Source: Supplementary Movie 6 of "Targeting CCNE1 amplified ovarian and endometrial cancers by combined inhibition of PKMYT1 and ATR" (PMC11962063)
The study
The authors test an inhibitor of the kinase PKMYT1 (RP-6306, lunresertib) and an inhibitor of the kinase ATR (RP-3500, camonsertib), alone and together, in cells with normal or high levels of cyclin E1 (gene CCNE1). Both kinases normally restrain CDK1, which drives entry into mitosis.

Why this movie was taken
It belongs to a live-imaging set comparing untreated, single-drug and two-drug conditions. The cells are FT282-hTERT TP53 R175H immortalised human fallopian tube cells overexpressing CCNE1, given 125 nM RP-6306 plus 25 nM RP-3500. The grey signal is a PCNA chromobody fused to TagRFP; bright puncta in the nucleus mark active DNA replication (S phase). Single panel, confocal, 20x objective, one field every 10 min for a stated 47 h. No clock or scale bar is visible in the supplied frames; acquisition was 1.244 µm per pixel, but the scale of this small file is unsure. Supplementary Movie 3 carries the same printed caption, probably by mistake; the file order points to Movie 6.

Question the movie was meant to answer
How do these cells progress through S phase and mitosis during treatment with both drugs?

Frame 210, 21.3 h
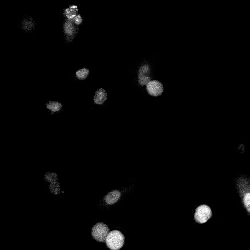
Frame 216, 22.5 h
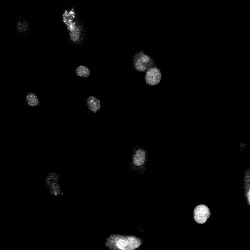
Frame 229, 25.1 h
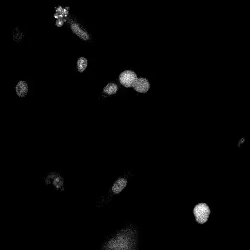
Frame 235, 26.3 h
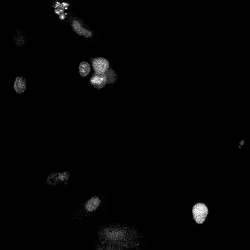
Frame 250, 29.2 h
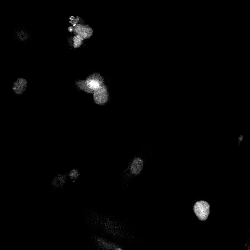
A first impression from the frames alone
Three daughters reach mitosis a similar, short time after replication texture first appears. Seen: coarse PCNA texture or foci begin at about 20.1, 23.9 and 24.5 h. The same cells appear mitotic at about 26.5, 29-31 and 31.0 h. At the notes' 0.70 conversion that is roughly 3.5-5 true hours from first visible texture to mitosis. Known: ATR loss permits extra origin firing, which can shorten S phase, and PKMYT1 loss advances CDK1. Inference: S phase may be compressed by origin firing, or cut off at a similar interval whether or not copying is finished. A similar interval in three cells looks more like a CDK1 timer than random checkpoint failure. Weak foci may hide the true S onset, so the interval is a lower bound.

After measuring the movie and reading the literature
Drugged cells divide soon after copying DNA
Three drug-treated cells entered division about 3 to 6 hours after DNA-copying spots became visible, but the exact similarity depends on how the spots are scored and up to two of five untreated cells were just as quick, so there is no good evidence for a built-in timer.

Cells normally finish copying their DNA, pause in G2, then divide. The first reader saw three daughters in the two-drug movie acquire coarse PCNA texture and divide a similar, short time later, and suggested a CDK1 timer or a compressed S phase. No test of either cause can be run from these files: there is no CDK1 reporter, no EdU, and no securely labelled untreated CCNE1-high movie.

The timing itself stands in part. After removing duplicate frames, 283 images at 10 min give 47 h. The three cells round up at frames 234-235, 248-250 and 258. Texture onset to rounding is 5.3, 4.2 and 5.3 h at one threshold and 4.3, 3.7 and 2.7 h at a stricter one; over 18 settings it ranges from 2.7 to 5.7 h. So 3 of 3 are short, but their equality is fragile, and two are sisters. Of three other measured mitoses in the movie, two lack a sustained foci phase.

The same measurement finds the obvious late foci of untreated wild-type cells in Movie 1. Depending on setting, 0 to 2 of these 5 cells are as quick as the slowest treated cell. Onset-to-mitosis is shorter in the treated cells at p≤0.05 in 5 of 18 settings, and the length of the foci phase in 0 of 18, though with 3 against 5 cells that cannot show equality.

The clearest contrast is the gap after foci fade: 0.5-1.3 h treated, 1.5-4.2 h untreated at threshold 0.25. This too is weak. It reaches p=0.036 in 8 of 18 settings and, if any late texture run counts, in none; one untreated cell has a late second run, another drops to 0.7 h in two settings, and one Movie 3 cell reads 0.5 h in several. ATRi-alone (2 of 2) and PKMYT1i-alone (2 of 4) cells also show gaps of 1 h or less, so it is not special to the combination. Drug and genotype are confounded.

The paper defines and counts envelope breakdown with PCNA puncta (Fig. 5C); Figs 4, 6, 7, Supplementary Fig. 8 and all supplementary legends give no interval. Gallo 2022, in the same reporter cells with the PKMYT1 inhibitor alone, already measured phase times and found most CCNE1-high cells skip G2.

Verdict: a short interval is seen in three cells; the timer and compression readings are not supported; early mitotic entry with a shortened gap is the likeliest reading (about 0.55), is already published, and is only weakly supported by this movie.

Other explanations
1) Fixed CDK1 timer from S onset (first reader). For: intervals fall in one band at low threshold (4.2-5.3 h), 3 of 3. Against: 2.7-4.3 h at threshold 0.30; two cells are sisters; 2 of 3 other measured mitoses in this movie lack a sustained foci phase; up to 2 of 5 untreated cells are as short. Untested: CDK1 activity. About 0.05.
2) Shorter S phase through extra origin firing. For: the onset-to-mitosis interval is shorter than Movie 1 with p≤0.05 in 5 of 18 settings (otherwise 0.051-0.393). Against: duration of visible foci differs in 0 of 18 settings (p 0.071-1.0), but 3 v 5 cells has little power, so equal length is not shown. Paper's fibres are shorter in OVCAR3, which neither proves nor excludes more origins. About 0.10.
3) Detection limit plus ordinary cell-to-cell variation: early S is invisible at 1.244 µm pixels and the three cells sit at the short end of a normal range. For: onset moves by up to 2.7 h with threshold; nuclear area rises before texture; WT onsets span 3.8-9.7 h; the gap test fails under the broader definition. About 0.25.
4) Mitosis always cuts into visible S phase. For: L2 and m24 textured to ~0.5 h before rounding. Against: C and L1 become smooth for about 1-2 h first (2 of 3). Unseen replication is not excluded. About 0.05.

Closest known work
Nearest, opened: PMC9046089 (Gallo 2022). Same FT282 TP53 R175H PCNA-chromobody system, WT and CCNE1-high, RP-6306 alone (500 nM, 23 h). It measured phase transit times and first G2 length; most treated CCNE1-high cells entered mitosis before finishing replication, parental cells mostly had a clear G2, and untreated CCNE1-high cells have a slightly extended S. Left as new here: only the second drug and the S-onset-to-mitosis interval in three cells, which is too few to count as a result.
PMC6039720 (passages opened): PCNA chromobody; replication restrains CDK1/PLK1, and CHK1 inhibition gives mitotic-kinase activity while foci persist; U2OS/RPE cells, no PKMYT1 inhibitor.
PMC12008674 (passages opened): WEE1 inhibition shortens G2; U2OS.
PMC11962063: source, opened. PMC13161751 (ATR plus PKMYT1 inhibition with carboplatin, breast cancer): abstract opening only.

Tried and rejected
My first version said the post-foci gap separates the groups (p=0.036 or 0.071). Testing all 18 settings showed p=0.036 in only 8, and 0 of 18 under a definition counting any late texture run, so the claim was narrowed and its probability cut from 0.75 to 0.55. The claim that foci duration is unchanged was cut to 'no difference detected, low power'.
Other failures: a check returned no output; automatic mitosis detectors were too strict, so events come from a relaxed detector plus visual gallery, a selected set; nearest-neighbour tracking swapped C and L1 near unique frame 167, corrected with waypoints. Movie 2 gave no aligned event. Several PKMYT1i cells, Movie 3 cell a and m24 are left-censored. Dim early-G1 texture at 20-23 h was not counted as S phase because noise rises at low brightness.

